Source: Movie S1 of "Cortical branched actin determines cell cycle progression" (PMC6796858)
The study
The authors use drugs, gene depletion and overexpression in human mammary epithelial cells to ask whether particular actin structures influence the cell cycle. The Arp2/3 complex makes branched actin networks.

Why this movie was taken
It accompanies the drug experiments and concerns mitosis and cytokinesis in MCF10A cells, an immortalised, non-transformed human breast line. Left column: CK-689, the inactive control compound. Right column: CK-666, which blocks Arp2/3 activation. The three rows appear to be three example fields per treatment (not stated). Phase contrast (grey) is overlaid with nuclear fluorescence that matches the paper's FUCCI cell cycle reporters: red, a Cdt1 fragment, marks G1; green, GFP-Geminin, marks S-G2; orange nuclei show both signals. The use of the FUCCI line is inferred from the colours. The printed clock runs from 0 to 1240 min over 125 frames, so about 10 min per frame. Drug dose, time of drug addition and scale bar length are not given.

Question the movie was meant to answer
How does division, including the separation of daughter cells, proceed in cells given the Arp2/3 inhibitor compared with the inactive control?

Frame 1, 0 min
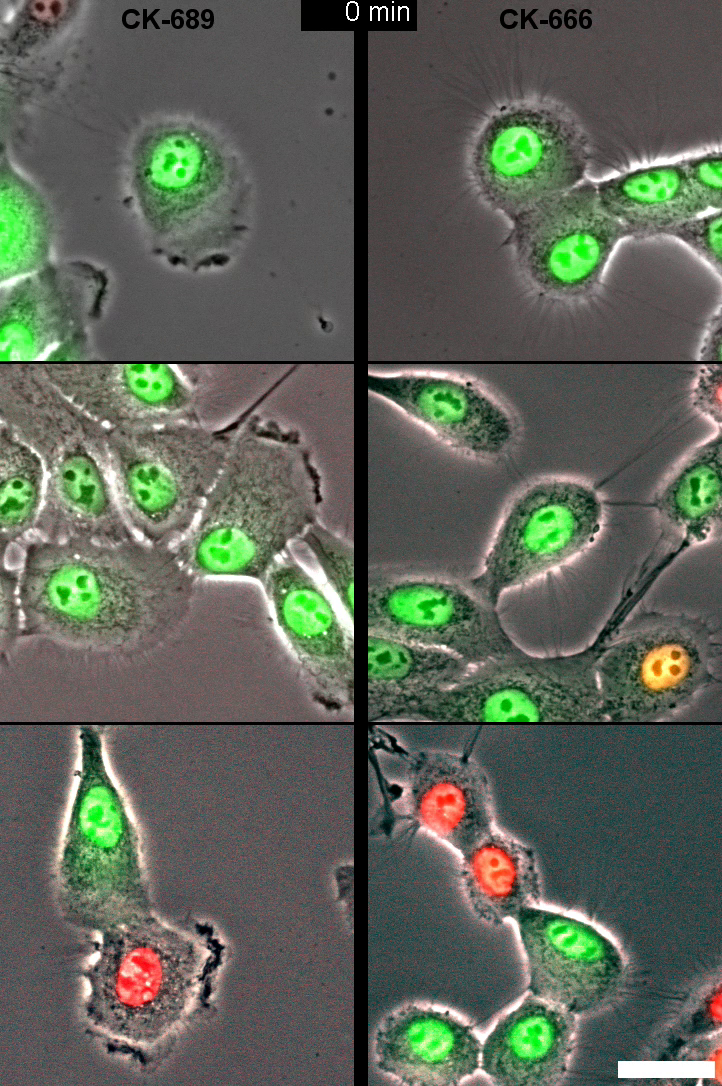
These mammary epithelial cells crawl, touch neighbours and divide, and actin serves all three activities. Arp2/3 nucleates branches on existing filaments, and the resulting network pushes out lamellipodia. In mitosis, cells usually round up under a contractile cortex, then a largely formin-built, myosin-driven ring pinches them in two. The daughters respread and pull apart before abscission cuts the last bridge. The experiment asks which of these steps need branched actin.

Arp2/3 inhibition probably already shapes the treated cells. Several control cells extend broad, thin lamellae whose free edges fold into phase-dark ruffles, the expected product of branched networks. CK-666 cells lack such ruffles and instead bristle with fine, straight projections, either filopodia built from unbranched bundles or retraction fibres left as the edge withdrew; one frame cannot separate these.

Most cells in both columns are in S-G2, with GFP-Geminin filling nuclei around dark nucleoli. A few carry the Cdt1 reporter of G1, and one CK-666 cell carries both, consistent with the G1/S transition. One control cell at the edge of the top field is probably already entering mitosis: Geminin fills a broad area of its body and no nucleoli show, as expected once the nuclear envelope has opened. No cell has rounded fully, and the other Geminin-positive nuclei look intact.

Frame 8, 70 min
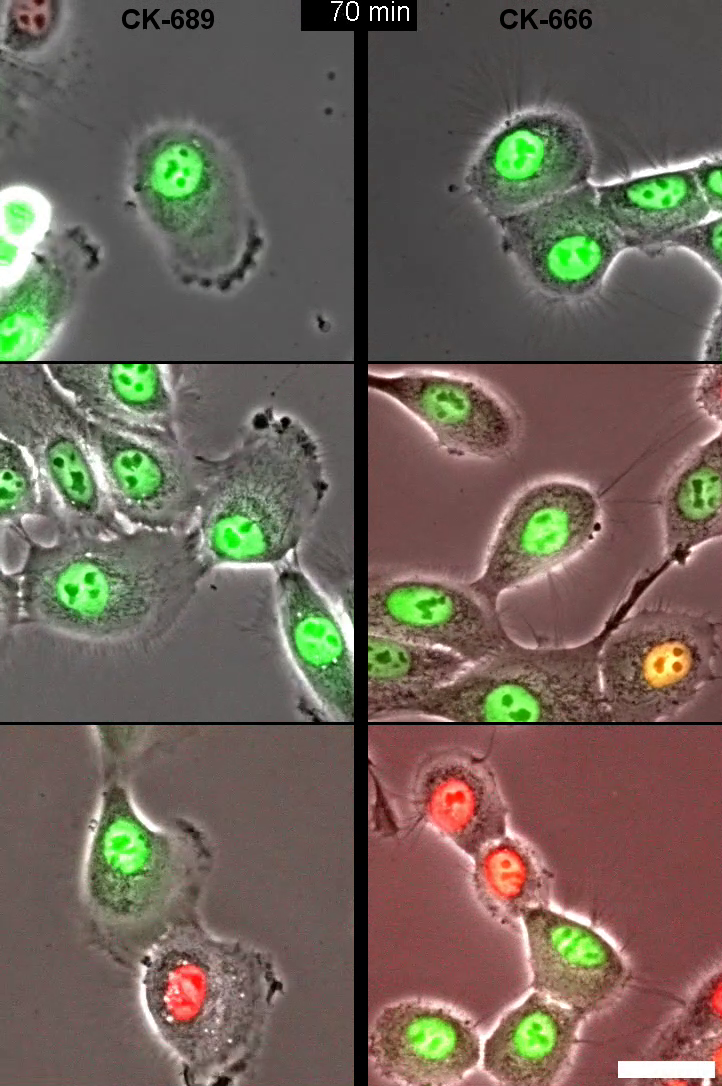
A control cell at the edge of the top field goes through mitosis and begins to divide. Its Geminin was already spread through a broad area at 0 min; it has rounded by 40 min, with the bright phase halo of a tall, detached cell, and by 70 min it is pinched into two lobes. In other cells, a stiffened actomyosin cortex drives rounding, and a contractile ring pinches after chromosomes separate. Both lobes still hold GFP-Geminin, which APC/C normally destroys from anaphase onward, so degradation is probably incomplete.

Other control cells keep remodelling their edges. The isolated cell extends its ruffled lamella, and the S-G2 cell in the bottom field spreads a new one from its flank, probably through Arp2/3-driven branching. CK-666 cells move little and build no comparable lamellae, supporting inhibition. None visibly rounds, and the double-positive cell stays so. One division is too few to show a difference in mitotic entry.

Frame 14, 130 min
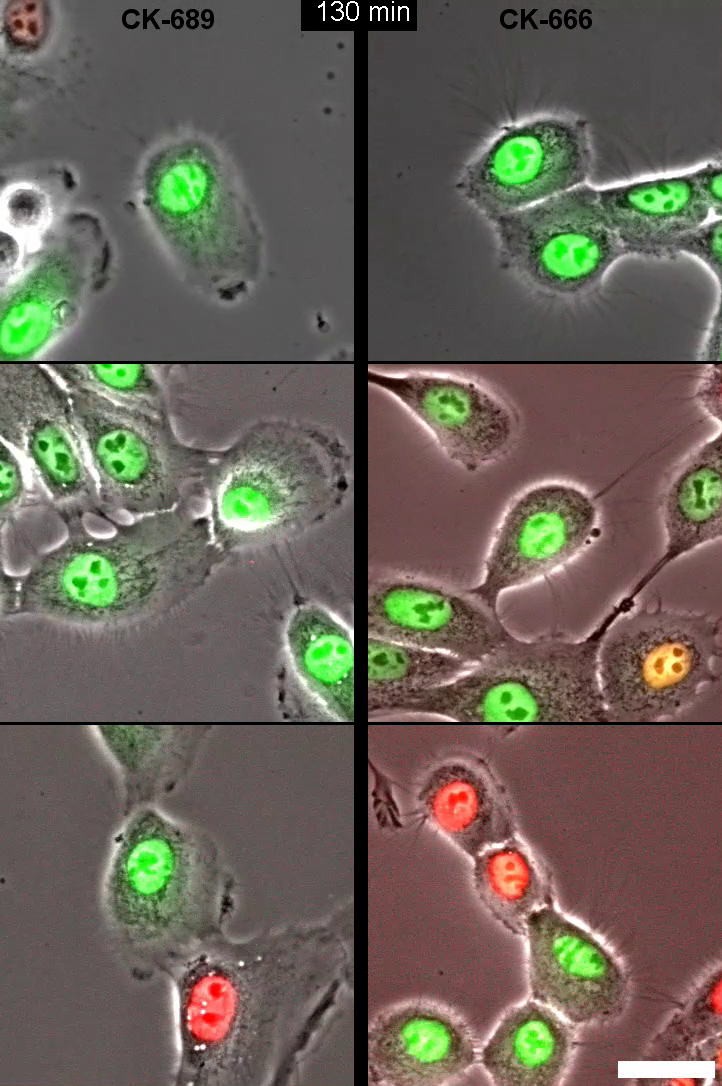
The dividing control cell completes its mitotic-exit switch. GFP-Geminin in both lobes falls sharply by 80 min and is essentially gone by 90 min, supporting the earlier inference that APC/C was still clearing it at 70 min. The daughters now carry neither reporter, as expected in very early G1, since the Cdt1 fragment takes time to accumulate. They stay rounded and adjacent, so ingression has clearly partitioned the cell, but phase contrast cannot show whether abscission has occurred. A thin ruffle beside the upper daughter at 130 min may be the start of respreading.

Other control cells keep moving. The G1 cell spreads a broad ruffled lamella, while the S-G2 cell beside the epithelial cluster pushes its front out and draws its rear forward, leaving a stretched strand to its neighbour. Its body thickens around the nucleus, from retraction or perhaps early rounding.

CK-666 cells barely change position, edges or reporter state, and none rounds. This fits lost branched-actin protrusion but does not yet establish a mitotic delay.

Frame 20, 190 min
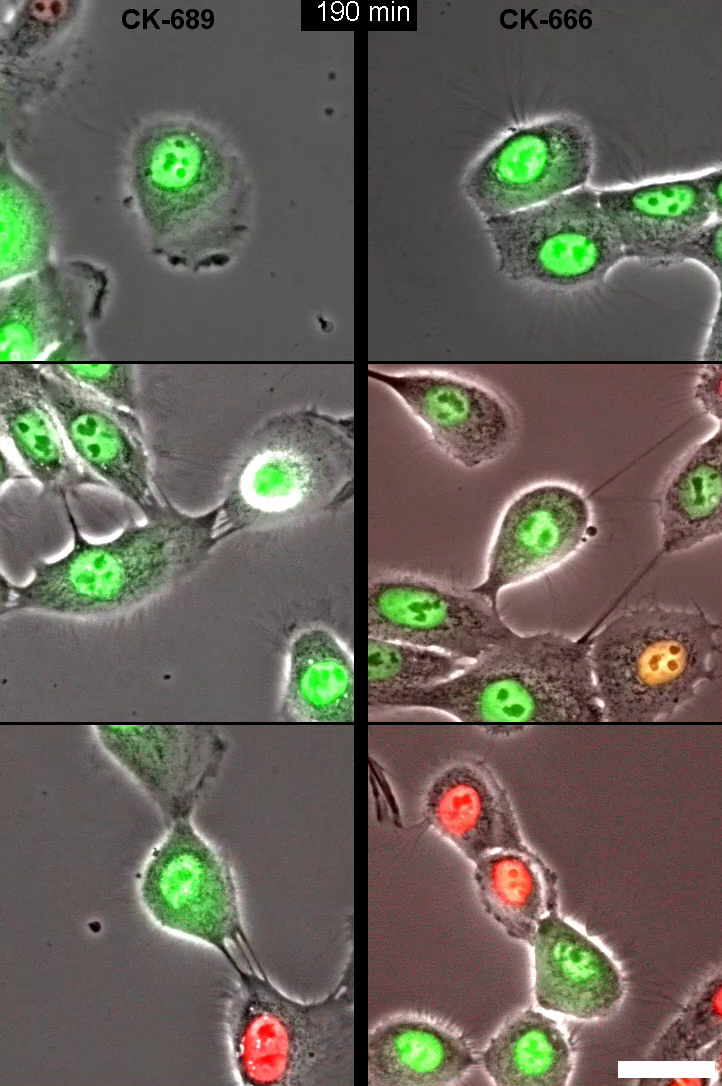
The first control daughters settle into G1 by respreading: between 130 and 180 min they lose the bright halo of a tall cell, flatten until dark nucleoli show in the rebuilt nuclei, and push out ruffled edges, probably through Arp2/3-driven branching. The 190 min view of that field shows the undivided cell of 0 min again and is a repeat of the first frame, so it carries no information about re-entry into S-G2.

Two other control cells change shape. The cell beside the cluster draws up its body until a full halo rings it, while its lamella still spreads and its Geminin stays compact. The S-G2 cell in the bottom field withdraws its ruffled flank, leaving strands to its departing G1 neighbour; its nucleus becomes less distinct as Geminin signal grows around it, from thickening or early envelope breakdown.

CK-666 cells stay spread and almost immobile, but two are also approaching mitosis by 190 min. In the middle teardrop cell and the lowest S-G2 cell of the bottom field's chain, nuclear Geminin dims without a comparable fall in the cell's total, which suggests that it is beginning to leave the nucleus. The treated double-positive cell stays double-positive.

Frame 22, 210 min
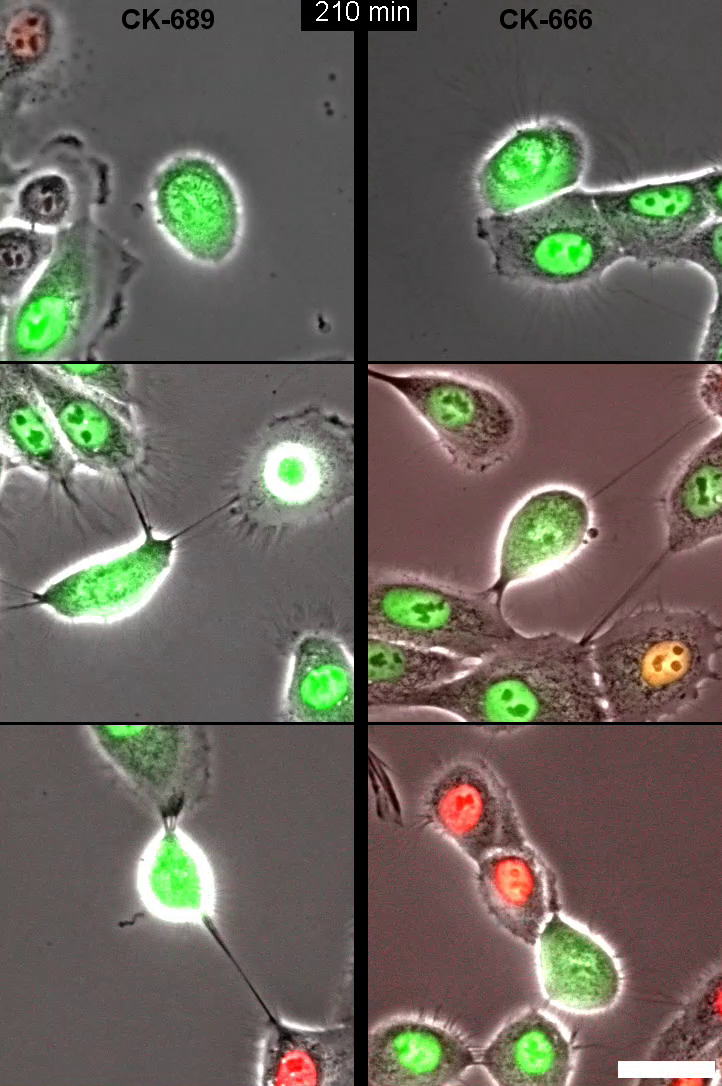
Cells in both treatments now enter mitosis, so Arp2/3 inhibition does not prevent G2 cells from getting this far. In one cell of each of the six fields, GFP-Geminin spreads from the nucleus through the cell body. In five of them the nucleus and its nucleoli are lost by about 200-210 min, fitting nuclear envelope breakdown, which releases nuclear proteins; the top CK-666 cell is slightly behind, with a nuclear outline still visible at 210 min. Such close timing suggests the fields were aligned on mitotic entry, so entry times cannot be compared between treatments.

Cell margins retract as rounding begins, probably under cortical actomyosin tension. The isolated top control cell withdraws its ruffled lamella. The middle and bottom control cells withdraw to thin strands anchored to neighbours and gain strong halos. The CK-666 cells also thicken, less completely so far, and the teardrop cell keeps its tail.

The haloed control cell beside the cluster keeps its lamella and compact Geminin, so it is not clearly mitotic.

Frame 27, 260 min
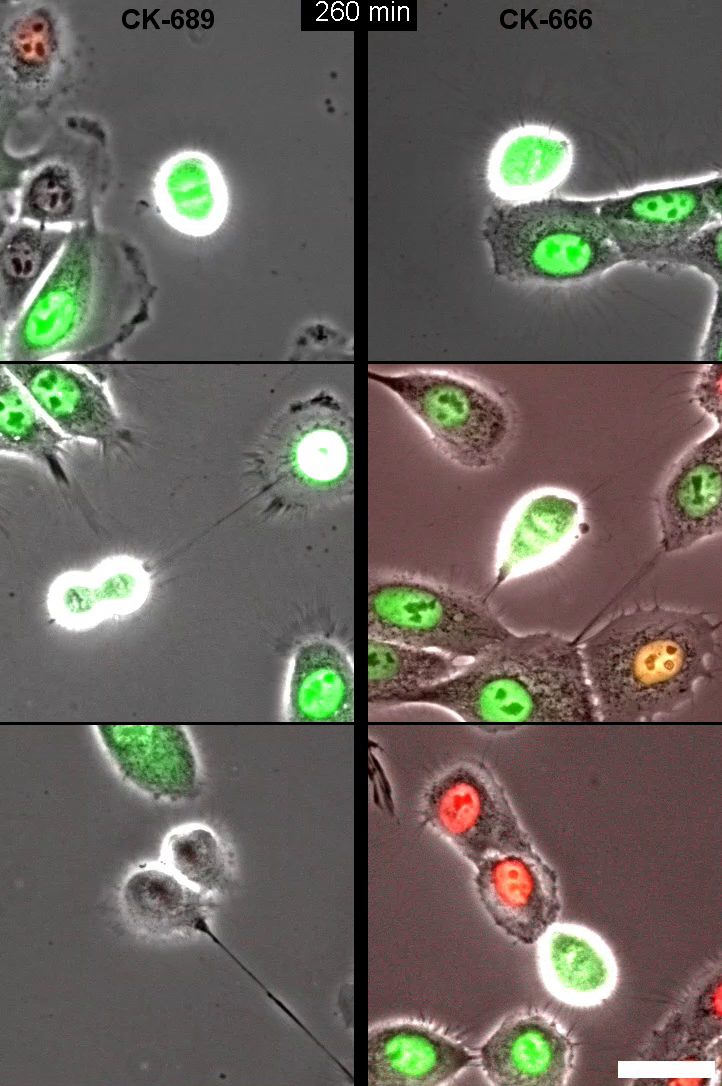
The control cells pass from mitotic rounding into division, while the CK-666 cells also round but none has divided by 260 min. The middle control cell lets go of most of its strands by 230 min, then is cleaved into two lobes by 260 min, probably by an actomyosin ring, with GFP-Geminin weaker but still present. The bottom cell goes from a rounded, Geminin-bright cell at 240 min to two almost Geminin-free daughters at 250 min, so APC/C-driven destruction is nearly finished within one frame interval. Its daughters lose most of their halo and begin respreading by 260 min; the lower one keeps the long strand.

The top control cell keeps strong Geminin and shows a transverse band, probably aligned chromosomes awaiting anaphase. The top and middle CK-666 cells show similar bands, so spindle assembly seems possible under inhibition; the middle cell rounds incompletely, keeping its tail. With one control also undivided, a mitotic delay remains unproven.

The haloed control cell grows taller but retains its lamella without dividing.

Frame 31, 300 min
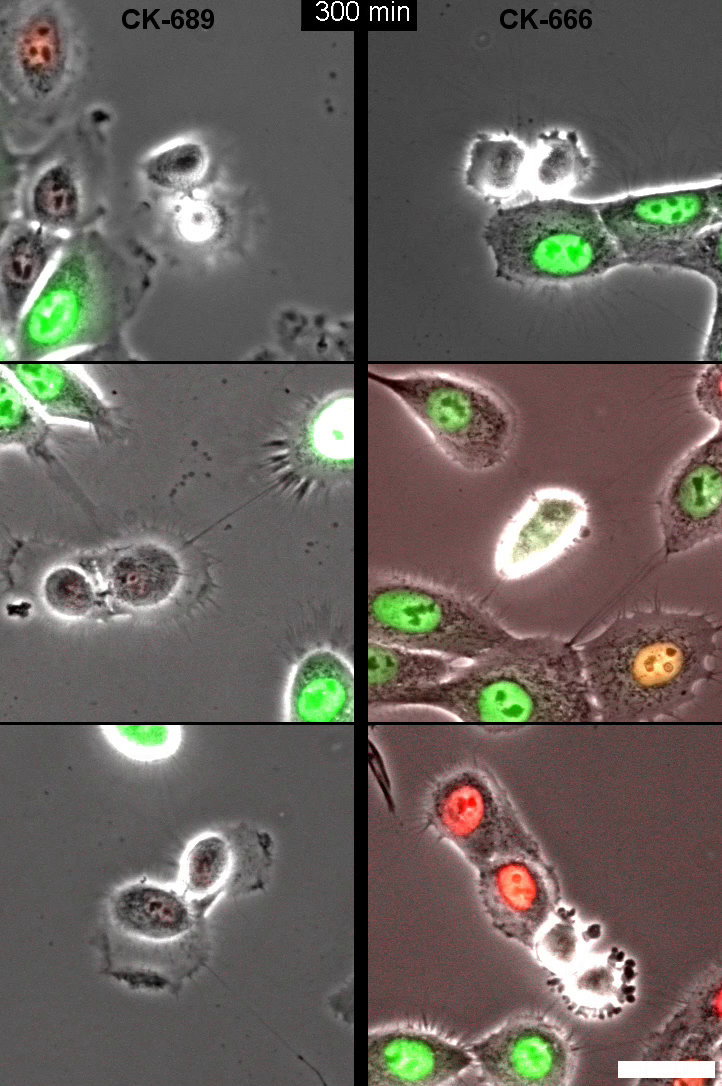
CK-666 cells can leave mitosis and furrow: the top and bottom treated cells each become two lobes by 300 min, while GFP-Geminin disappears, consistent with APC/C activation. Ring constriction therefore seems possible under inhibition, although phase contrast cannot show abscission. The middle treated cell loses much of its Geminin but remains one elongated body, so its furrowing may lag or fail.

The contrast so far is at the cell margin. Treated daughters stay compact and studded with dark, rounded protrusions, most prominently in the bottom pair. These are probably blebs, where cytoplasmic pressure lifts membrane off the cortex; anaphase cells can bleb normally, and the top control briefly shows small ones as it cleaves at 280 min. The middle and bottom control pairs instead spread lamellae within 20–40 min, and the bottom daughters extend ruffles on opposite sides, probably helping them separate. Faint Cdt1 reporter in their nuclei marks early G1.

Above them, another control cell rounds with diffuse Geminin, probably entering mitosis.

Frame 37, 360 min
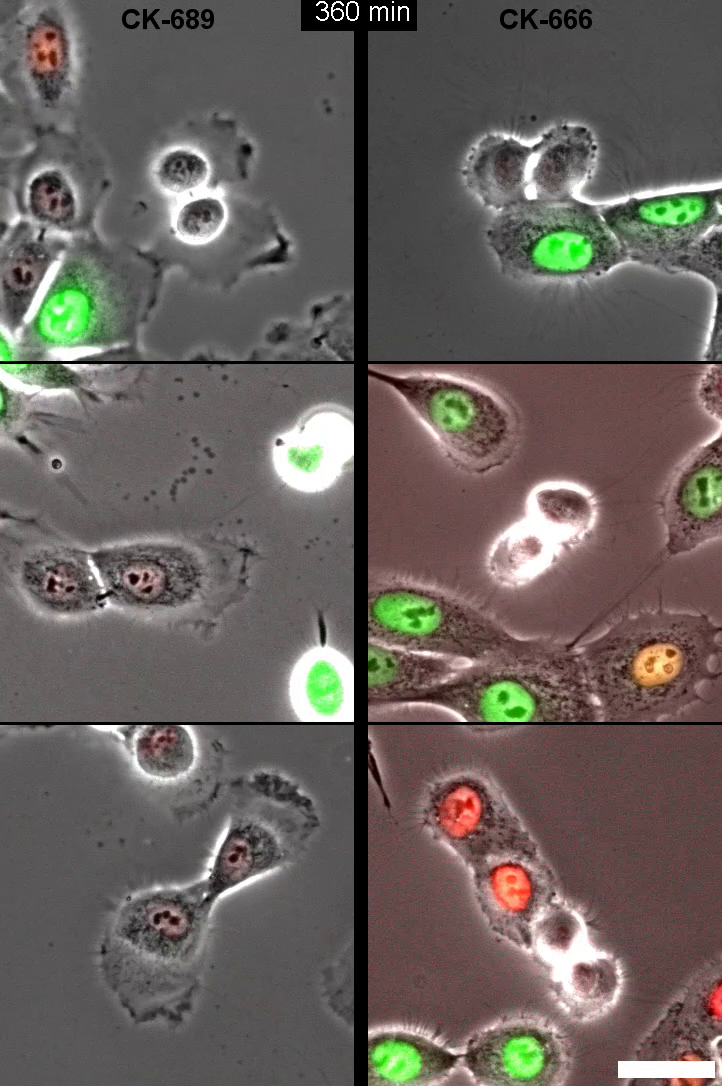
The middle CK-666 cell completes a visible furrow, so all three treated cells have now cleaved and the ring can constrict under inhibition. It loses GFP-Geminin and blebs at 310 min and forms two lobes by 320 min; the earlier lag was a delay, not a failure. From envelope breakdown to furrow it took about 110-120 min, against roughly 50-80 min in the three matched controls and 70-100 min in the other two treated cells. Slower chromosome alignment could explain this, since CK-666 hinders congression in RPE-1 cells (PMC6520610), but the numbers are tiny. The bottom treated pair loses its blebs by 330 min, as the cortex presumably reattaches to the membrane after mitosis.

Treated daughters remain pressed together without broad lamellae. The top pair still flattens and gains faint Cdt1 reporter, so limited spreading and early G1 entry proceed. The bottom control daughters instead push ruffled lamellae outward from opposite ends, stretching a narrow waist between them; Arp2/3-driven protrusion probably supplies this traction. The middle control pair flattens but stays side by side, and abscission remains unresolved in every pair.

Two more control cells in the middle field round up; the long-haloed one pulls in its retraction fibres and is lobed by 360 min, probably starting cleavage. The cell above the bottom pair sheds Geminin by 320 min and respreads, evidently after mitosis.

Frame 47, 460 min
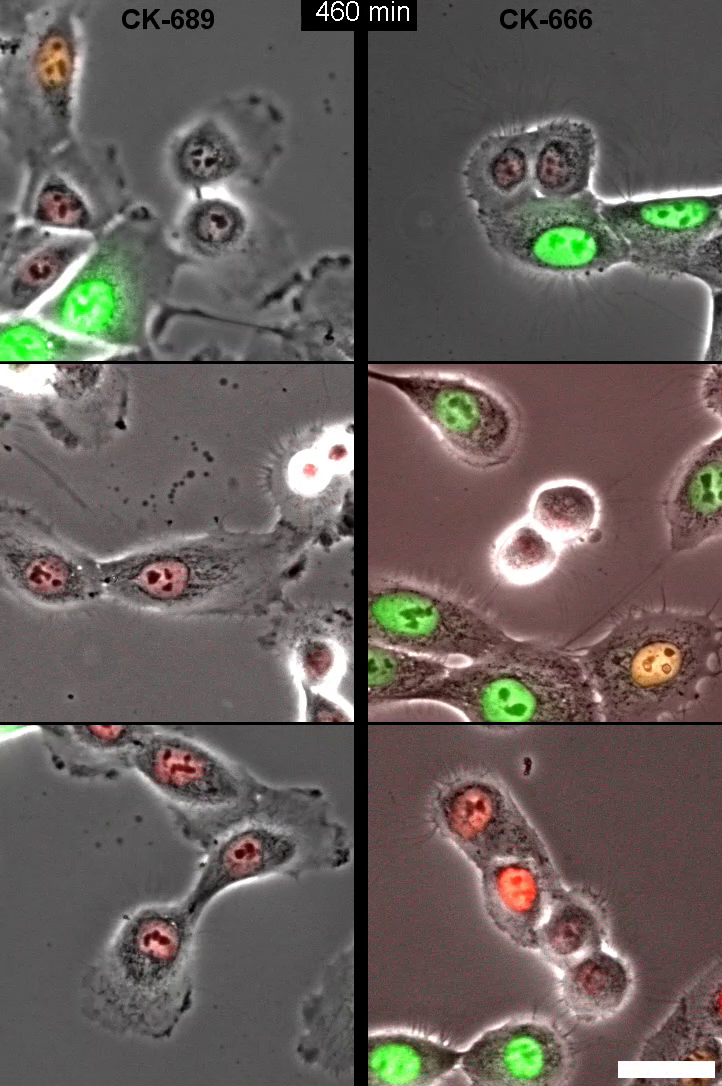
Branched-actin-driven motility probably now pulls control daughters apart, while CK-666 daughters flatten almost in place. The middle control pair, side by side at 360 min, lengthens as its leading daughter extends a broad lamella, reducing their contact to a narrow neck. The top pair spreads in opposite directions, leaving a thin dark link that may be the midbody bridge. The bottom pair keeps its waist, so final separation remains unproven. Two other control cells lose GFP-Geminin by 390 min and divide; the upper one's progeny then spread a spiky-edged lamella.

All treated pairs stay in contact. The top pair flattens until its bright cleft largely fades, probably through close apposition, although furrow regression is possible. The bottom pair flattens slightly; the middle pair remains tall. Cdt1 reporter strengthens in several daughters of both treatments, consistent with early G1.

An older control G1 cell gains Geminin and becomes double-positive, consistent with approaching or entering S phase. The CK-666 double-positive cell moves the other way: it still carries both reporters, but by now its Geminin has faded by about 40% from its early level and its Cdt1 signal by about a quarter. It is therefore not advancing into S phase in the normal pattern, and may be stalled or expressing less of both reporters; bleaching could contribute.

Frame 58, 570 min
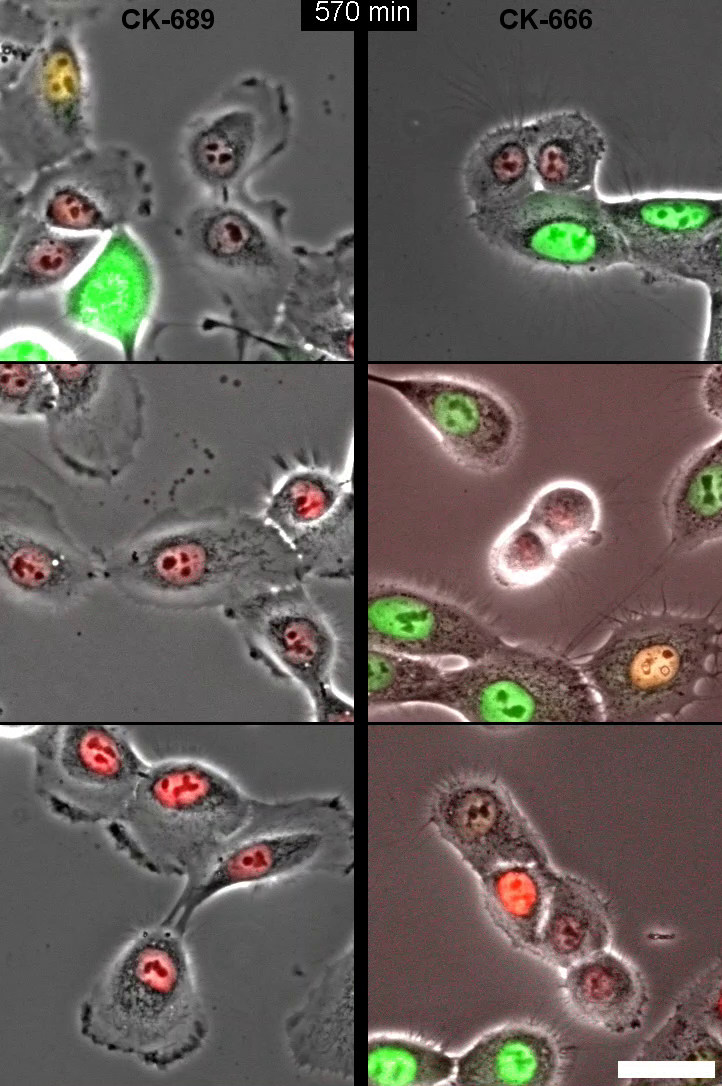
Branched-actin motility probably keeps stretching the control daughters apart, but the last links are slow to break. The top pair spreads lamellae while a short dark bridge, possibly the midbody, persists to 570 min. The middle pair's neck thins almost to nothing, and the bottom pair's waist narrows to fine strands as the lower daughter fans forward. In HeLa cells, pulling on the bridge delays the abscission machinery (PMC9730121), which may be why strong spreading does not bring a quick cut. The later daughters beside the middle pair lose their tall halos by about 520 min and respread, with stronger Cdt1 reporter.

The CK-666 pairs stay together. The bottom daughters flatten in place; the middle pair flattens only slightly and its cleft softens, so close apposition or partial furrow regression are both possible.

In the top control cluster, two S-G2 cells enter mitosis: Geminin fills one cell by about 530 min and the other by 570 min, as their margins retract. The control double-positive cell shifts further toward Geminin, supporting S-phase entry, whereas its CK-666 counterpart gains none. An older treated G1 cell, at the top of the bottom field's chain, loses most of its Cdt1 reporter between 460 and 570 min, but no Geminin replaces it. The control cell gained Geminin while its Cdt1 stayed high, so this fading looks more like loss of reporter expression than ordinary G1/S passage.

